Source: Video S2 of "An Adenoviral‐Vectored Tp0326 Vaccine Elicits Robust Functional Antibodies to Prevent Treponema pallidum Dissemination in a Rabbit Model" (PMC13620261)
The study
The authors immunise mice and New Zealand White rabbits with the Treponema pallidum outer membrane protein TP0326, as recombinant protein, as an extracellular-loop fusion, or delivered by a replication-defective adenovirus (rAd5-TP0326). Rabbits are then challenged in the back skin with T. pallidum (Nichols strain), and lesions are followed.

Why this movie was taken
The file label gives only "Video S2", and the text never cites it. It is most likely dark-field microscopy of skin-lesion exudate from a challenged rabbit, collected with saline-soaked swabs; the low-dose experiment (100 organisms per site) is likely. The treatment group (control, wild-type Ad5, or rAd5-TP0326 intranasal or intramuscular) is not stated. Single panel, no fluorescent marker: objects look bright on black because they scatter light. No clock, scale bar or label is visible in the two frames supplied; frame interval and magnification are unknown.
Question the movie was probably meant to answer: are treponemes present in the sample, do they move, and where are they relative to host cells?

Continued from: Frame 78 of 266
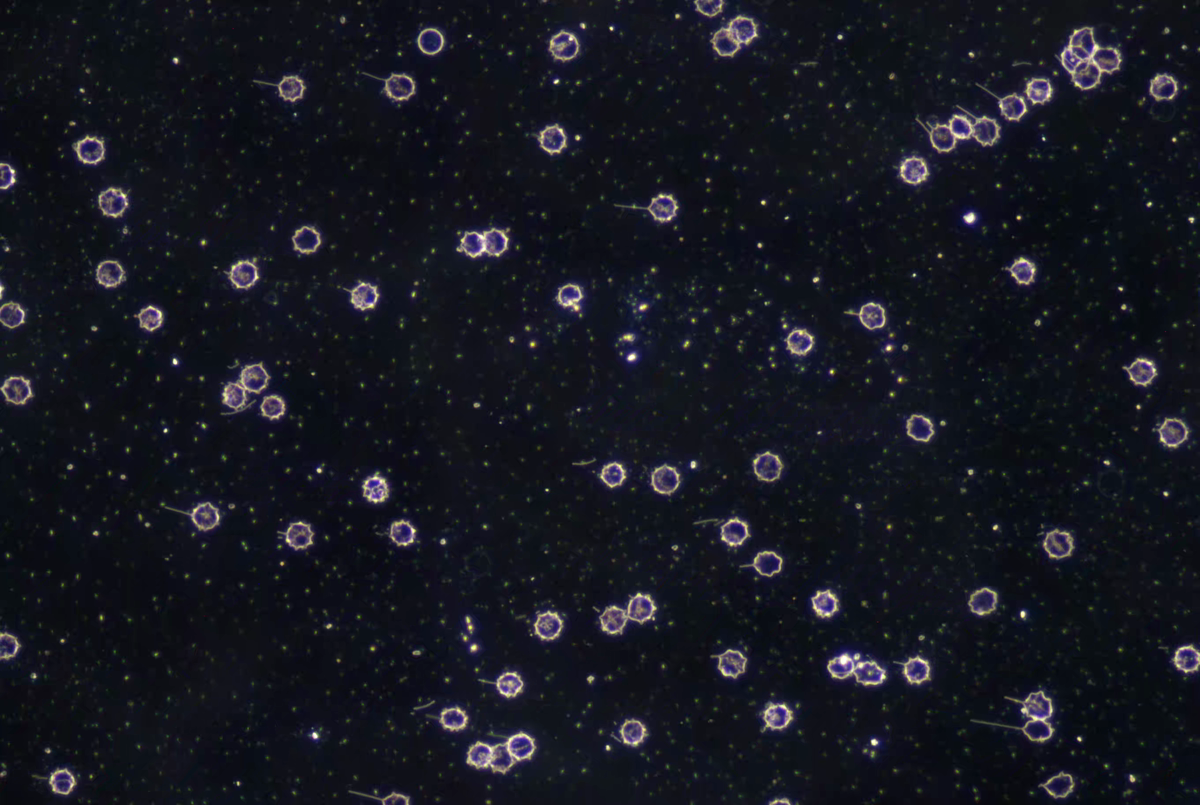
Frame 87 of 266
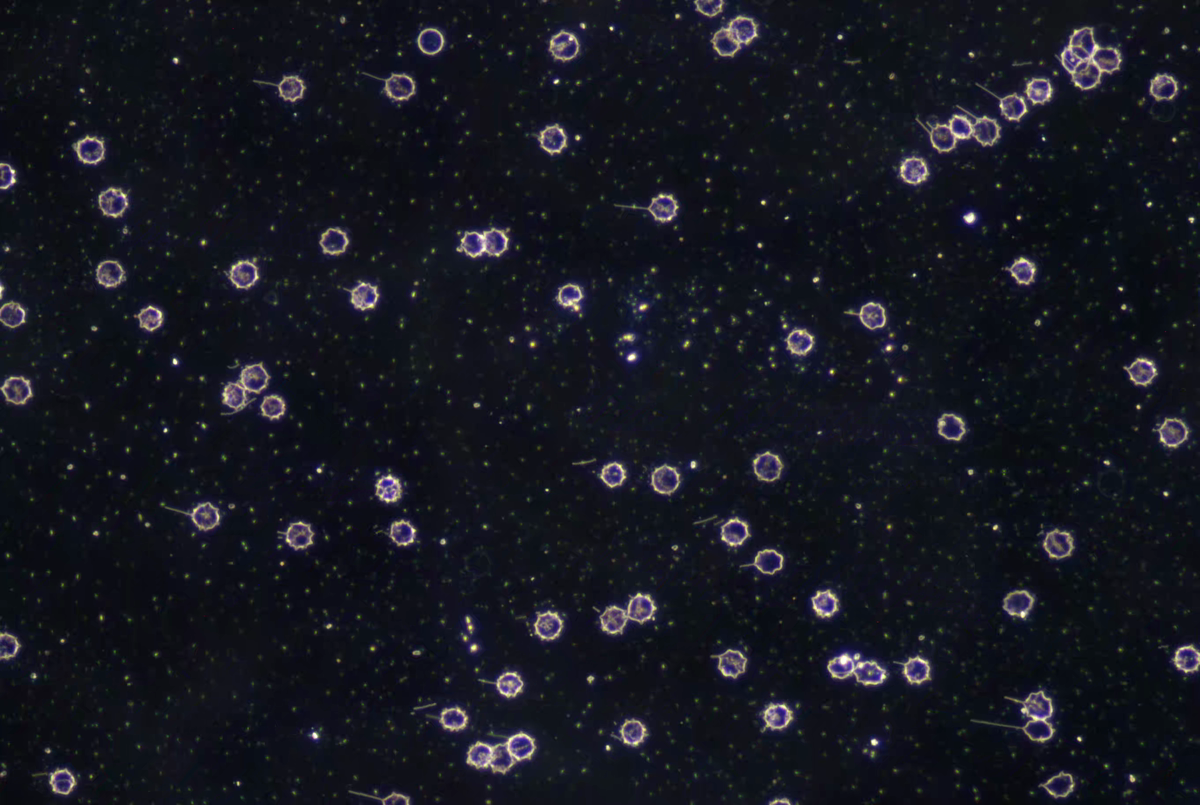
The flow now holds at a faster, nearly steady pace. The four loose erythrocytes cover roughly 0.5 to 1.25 diameters over a shorter interval. The fastest two glide past stationary specks without slowing; one speck stays fixed while a cell's outline passes across it. If these specks are stuck to the glass, the cells probably ride just above it. The slowest cell creeps evenly, which suits rolling or near-wall drag better than repeated catching.

The recovered flow probably also accounts for the filament shapes. Some anchored strands that had bowed after the lull are straighter again, as expected if drag draws out flexible strands held upstream; this needs no flagellar activity. Several strand-held erythrocytes also settle back downstream by a small fraction of a diameter, so their earlier recoil was reversible and elastic. The strand that parted from its erythrocyte stays bowed, perhaps because it now leans against the neighbouring cell. Attached *T. pallidum* remain plausible.

The free filament followed from the start drifts about one and a half diameters downstream. None swims upstream.

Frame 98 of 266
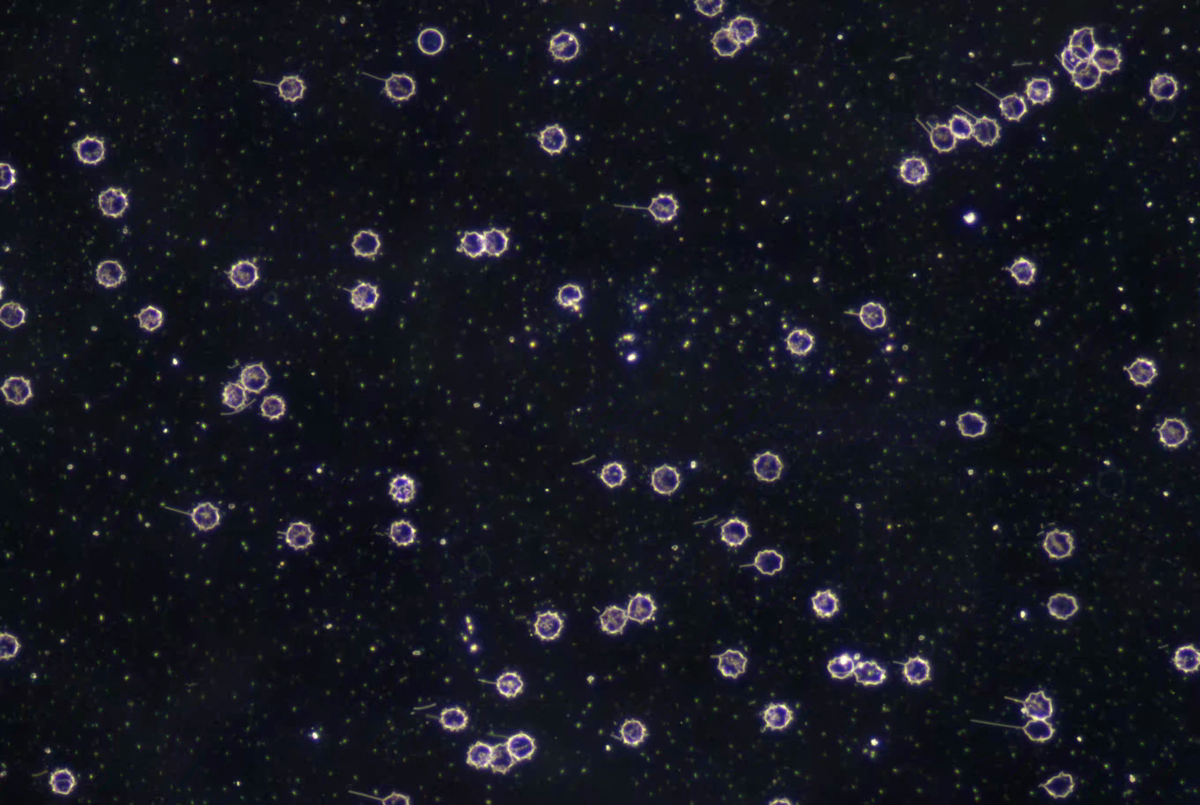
Flow stays nearly steady, so one loose erythrocyte now reveals its own adhesion. The cell that stops is one of the two that had been fastest from the start. It halts for about four frames mid-interval and then resumes at a lower speed, covering about 0.7 diameter. The cell that waited through the earlier lull keeps going, over just over one diameter, and the other fast cell covers about 1.6. Because these two do not pause with it, local catching on the glass explains the halt better than a change in flow. It also lets go without an evident rise in flow, which revises my earlier suggestion that release needs more drag: weak contacts, perhaps at spicule tips, probably break at random. The slowest cell covers about half a diameter but loses most of its speed in the second half, so it may be starting to catch too.

One free-lying filament bends while its position beside a stationary erythrocyte holds. With flow steady, this leans slightly toward local flexing, by *T. pallidum* or by thermal motion. The drifting filament travels about 1.8 diameters, only a little more than the fastest erythrocyte and in the same direction. None visibly swims upstream.

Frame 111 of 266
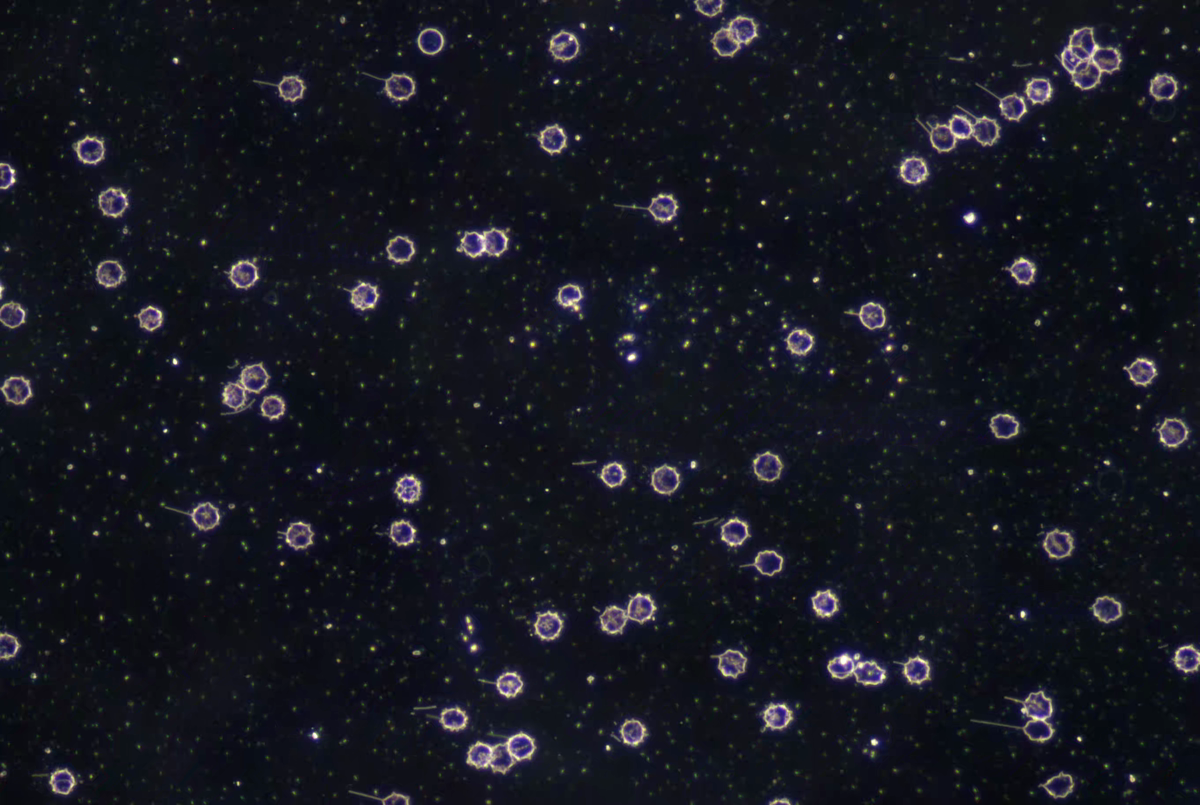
The flow rises briefly and then eases by about a third, and the three faster loose erythrocytes follow it together. They touch nothing and cover about 1.2, 1.25 and 1.6 diameters. The cell that paused last interval is among them, so its catching was temporary. The slowest cell instead advances only about 0.2 diameter, mostly early, then almost stops while the others continue. Its slowing began before the flow eased, so its membrane has probably caught on the glass, which corrects my suggestion that rolling or near-wall drag fits this cell better than catching.

The free-lying filament that bent beside a stationary erythrocyte is now nearly straight, still in place. No lasting rise in flow accompanies this, so stronger drag is unlikely to explain it. Flagellar flexing by an attached *T. pallidum* or thermal bending remains possible. The drifting filament has travelled about two diameters and now nears a free-lying filament by the large erythrocyte cluster, outpacing the cells. None advances upstream.

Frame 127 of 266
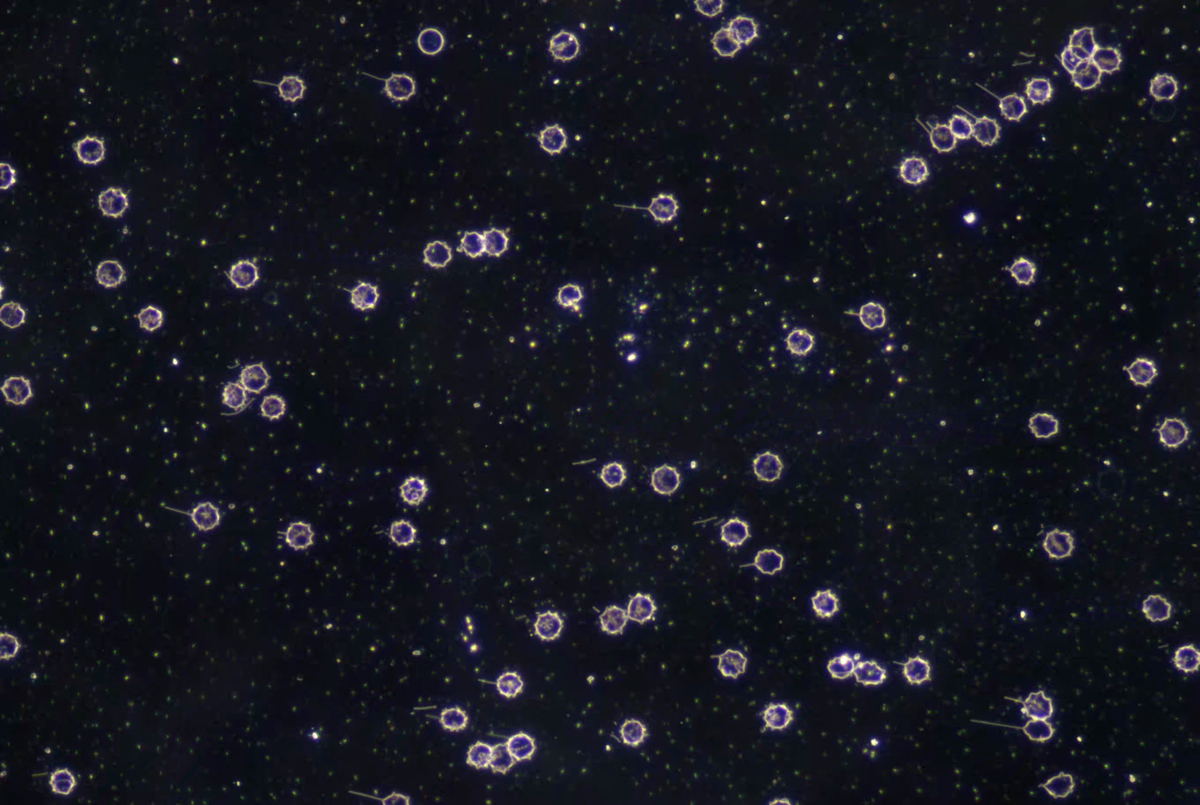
Flow still carries three loose erythrocytes downstream, by about 1.3, 1.4 and 1.8 diameters. The two isolated cells start slowly, quicken together near mid-interval and then ease slightly. They touch nothing, so a small shared pulse in flow explains this better than surface catching. The third shares the pulse and has come nearly to a stationary pair, but contact is not yet clear.

The slowest cell remains almost held, creeping only about 0.2 diameter, yet its interior pattern changes. It is probably pivoting on a contact with the glass, perhaps a few spicule tips, while drag turns the rest of the cell.

The drifting filament travels about 2.5 diameters and now lies beside the stationary free-lying filament near the large erythrocyte cluster. It quickens and eases with the erythrocytes, as a passive strand would; a swimming *T. pallidum* should not share their pulse so closely. It passes without being caught, so the two filaments do not visibly stick to each other. An anchored filament beside a stationary erythrocyte tilts without leaving, which allows either an attached treponeme or a passive strand. None visibly swims upstream.

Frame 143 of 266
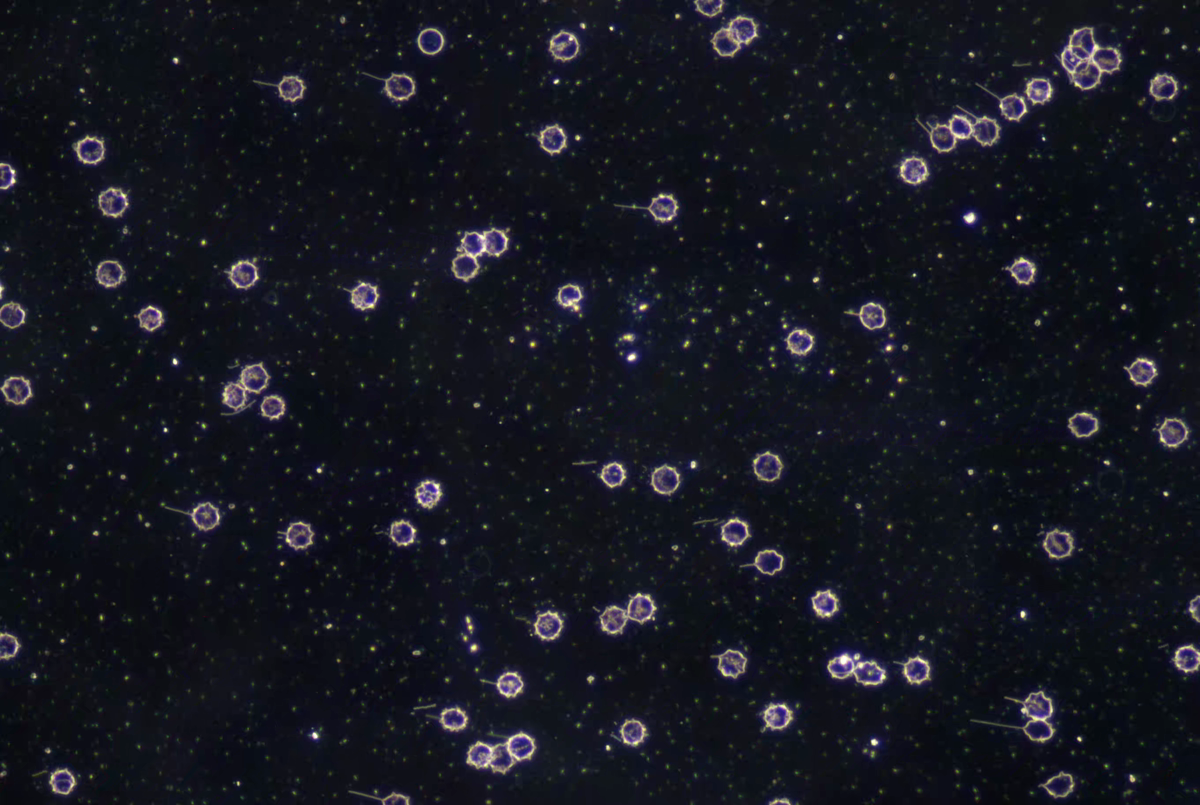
A third encounter shows that erythrocyte contact deflects a drifting cell without trapping it. The loose cell approaching the stationary pair reaches the nearer cell's rim, then veers sideways along it, covering about one diameter. It keeps moving throughout and the pair stays put, so this looks like steric deflection with weak adhesion, though the cell has not yet separated.

Two isolated cells each travel about one to 1.4 diameters, one of them leaving the field. The slowest cell, almost held before, now creeps over about half a diameter while its interior pattern changes. Its contact with the glass has probably loosened before any clear rise in drag, again suggesting random breaking of weak bonds, and it may be rolling.

The drifting filament meets erythrocytes too. It leaves the anchored filament behind, reaches the upstream rim of the large cluster, slows there and turns across the current along the rim, where it becomes hard to see. Blocking by the cells explains this without binding, though a *T. pallidum* that sticks to them would start the same way. Most anchored strands hold their upstream direction, and none swims upstream, so motility remains unproven.

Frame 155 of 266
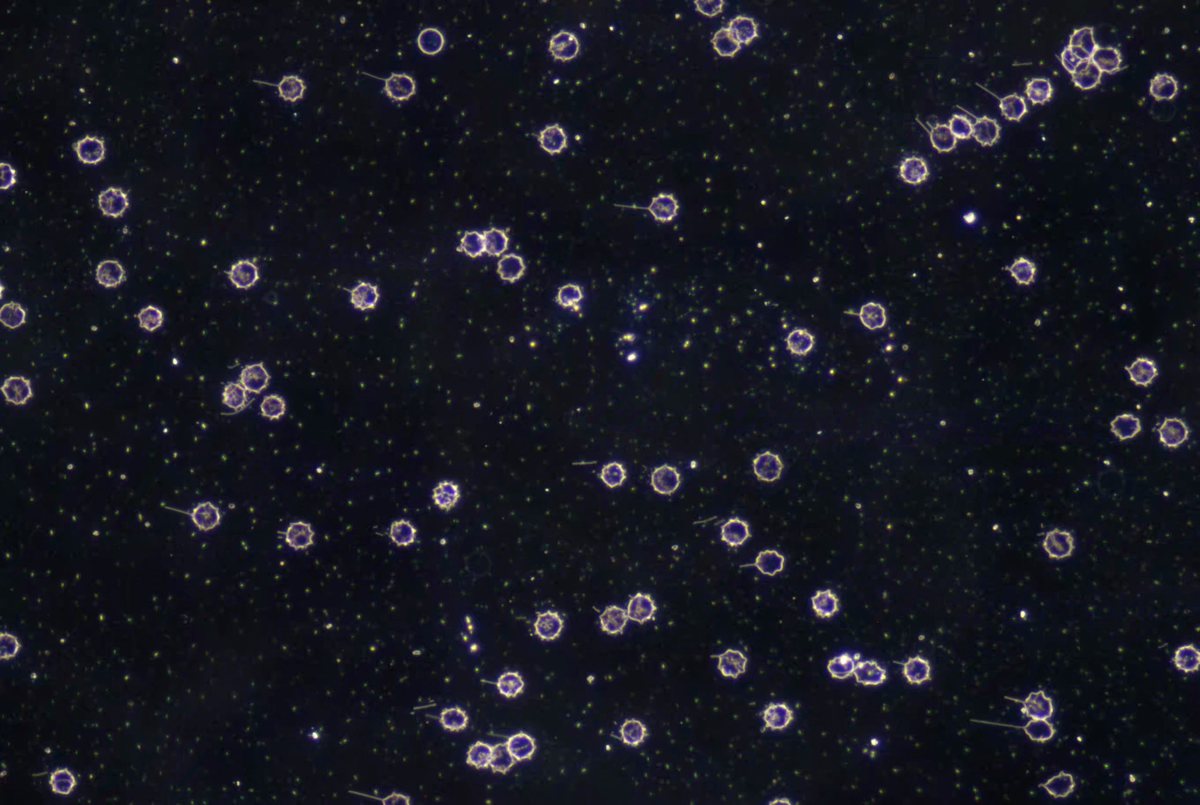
The loose erythrocyte deflected by the stationary pair now slides along both cells without being captured. It crosses their flank by about 1.6 diameters and starts to turn around the far cell, still touching or nearly so, while the pair stays put. An isolated cell covers about 1.5 diameters over the same time, so contact adds almost no drag. This supports steric deflection with little membrane adhesion.

Flow has probably strengthened. The isolated cell moves about 40% faster than in the last interval, and the slow cell also quickens, creeping over about 0.6 diameter while its interior pattern changes. Stronger drag acting on a rolling cell would explain this pace without further loss of adhesion.

The drifting filament also gets past its obstacle. It skirts or crosses the flank of the large erythrocyte cluster and now projects from the cluster's downstream side, so contact with several red cells has not captured it. The anchored filaments hold their upstream direction despite the faster flow. They remain plausible attached *T. pallidum*, but none swims upstream.

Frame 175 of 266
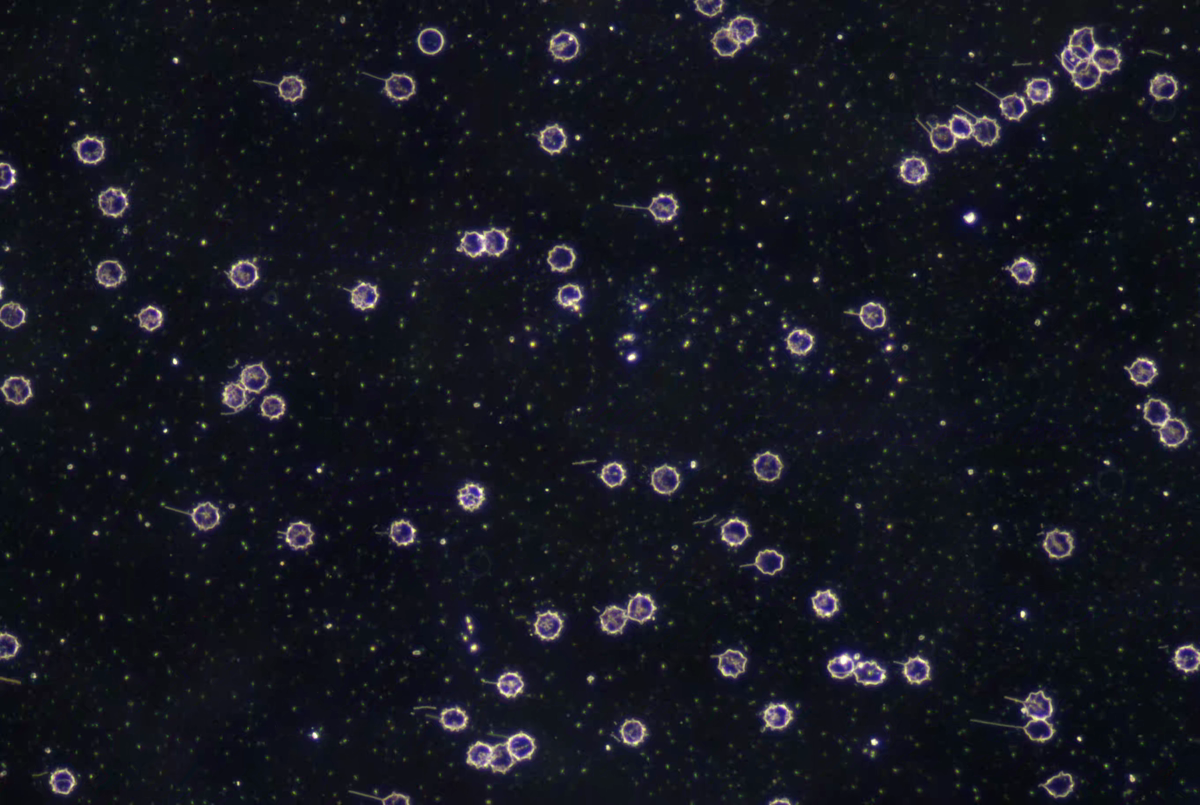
A fourth encounter shows that blocking matters even where adhesion is weak. One loose erythrocyte, previously isolated, runs into a stationary cell, nearly stalls at its rim, then veers sideways along it, covering just over one diameter. This qualifies my claim that contact adds almost no drag: that held for glancing contact, whereas a more head-on approach makes the cell wait until flow pushes it around. The cell deflected by the stationary pair has separated cleanly and travels about 1.8 diameters, while the slow one rolls or pivots over about 0.9. The pair-deflected cell's lower rate suggests flow has probably eased slightly.

The filament that reached the large cluster hangs at its downstream side for about ten frames, swinging as it goes, and then drifts free. Slow fluid in the cluster's lee, or a brief weak contact, would hold it like this; lasting binding to erythrocytes is not seen. A different, longer filament enters at the upstream edge of the field.

Beside two stationary erythrocytes, free-lying filaments become visibly bowed or wavy without leaving. *T. pallidum* from lesions is known to turn flatter and wavier as its motility declines (PMC12413778), so this is suggestive, but slackening drag or thermal bending could also produce it. None visibly swims upstream.

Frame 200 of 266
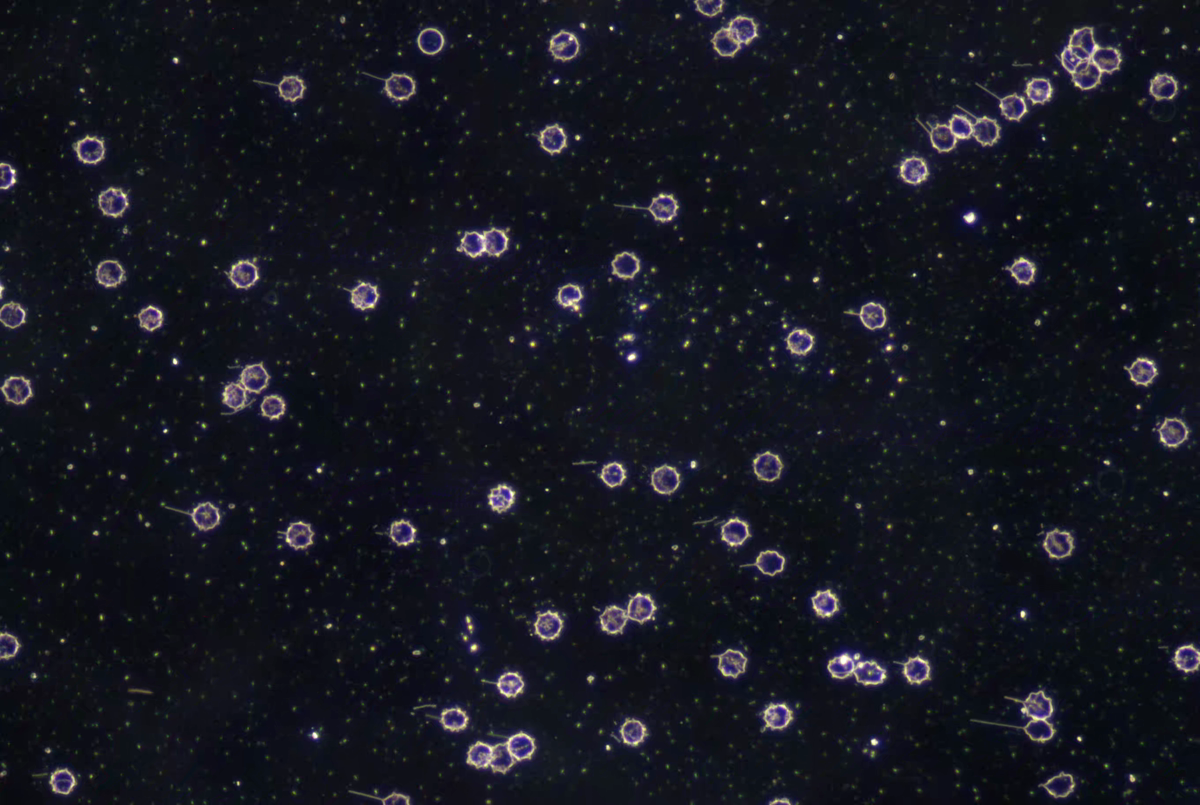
The current still carries the loose erythrocytes, and the fourth collision ends like the others: the cell that had stalled against its stationary neighbour slides around that cell's rim, comes free and leaves the field, while its neighbour stays put. Even a near head-on contact therefore forms no lasting bond. The pair-deflected cell passes close to another stationary cell without slowing and covers about 2.2 diameters. The slow cell creeps evenly over about one diameter as its interior pattern changes, consistent with rolling on the glass. Both steady paces suggest little change in flow.

The filament that entered at the upstream edge travels more than four diameters, about twice as fast as the faster erythrocyte, while lying mostly along the current. Its softer outline suggests a different focal plane, probably faster fluid higher up, so drift suffices without *T. pallidum* swimming. The bowed filaments beside stationary cells straighten somewhat but remain in place, with flexing still ambiguous. None visibly swims upstream.

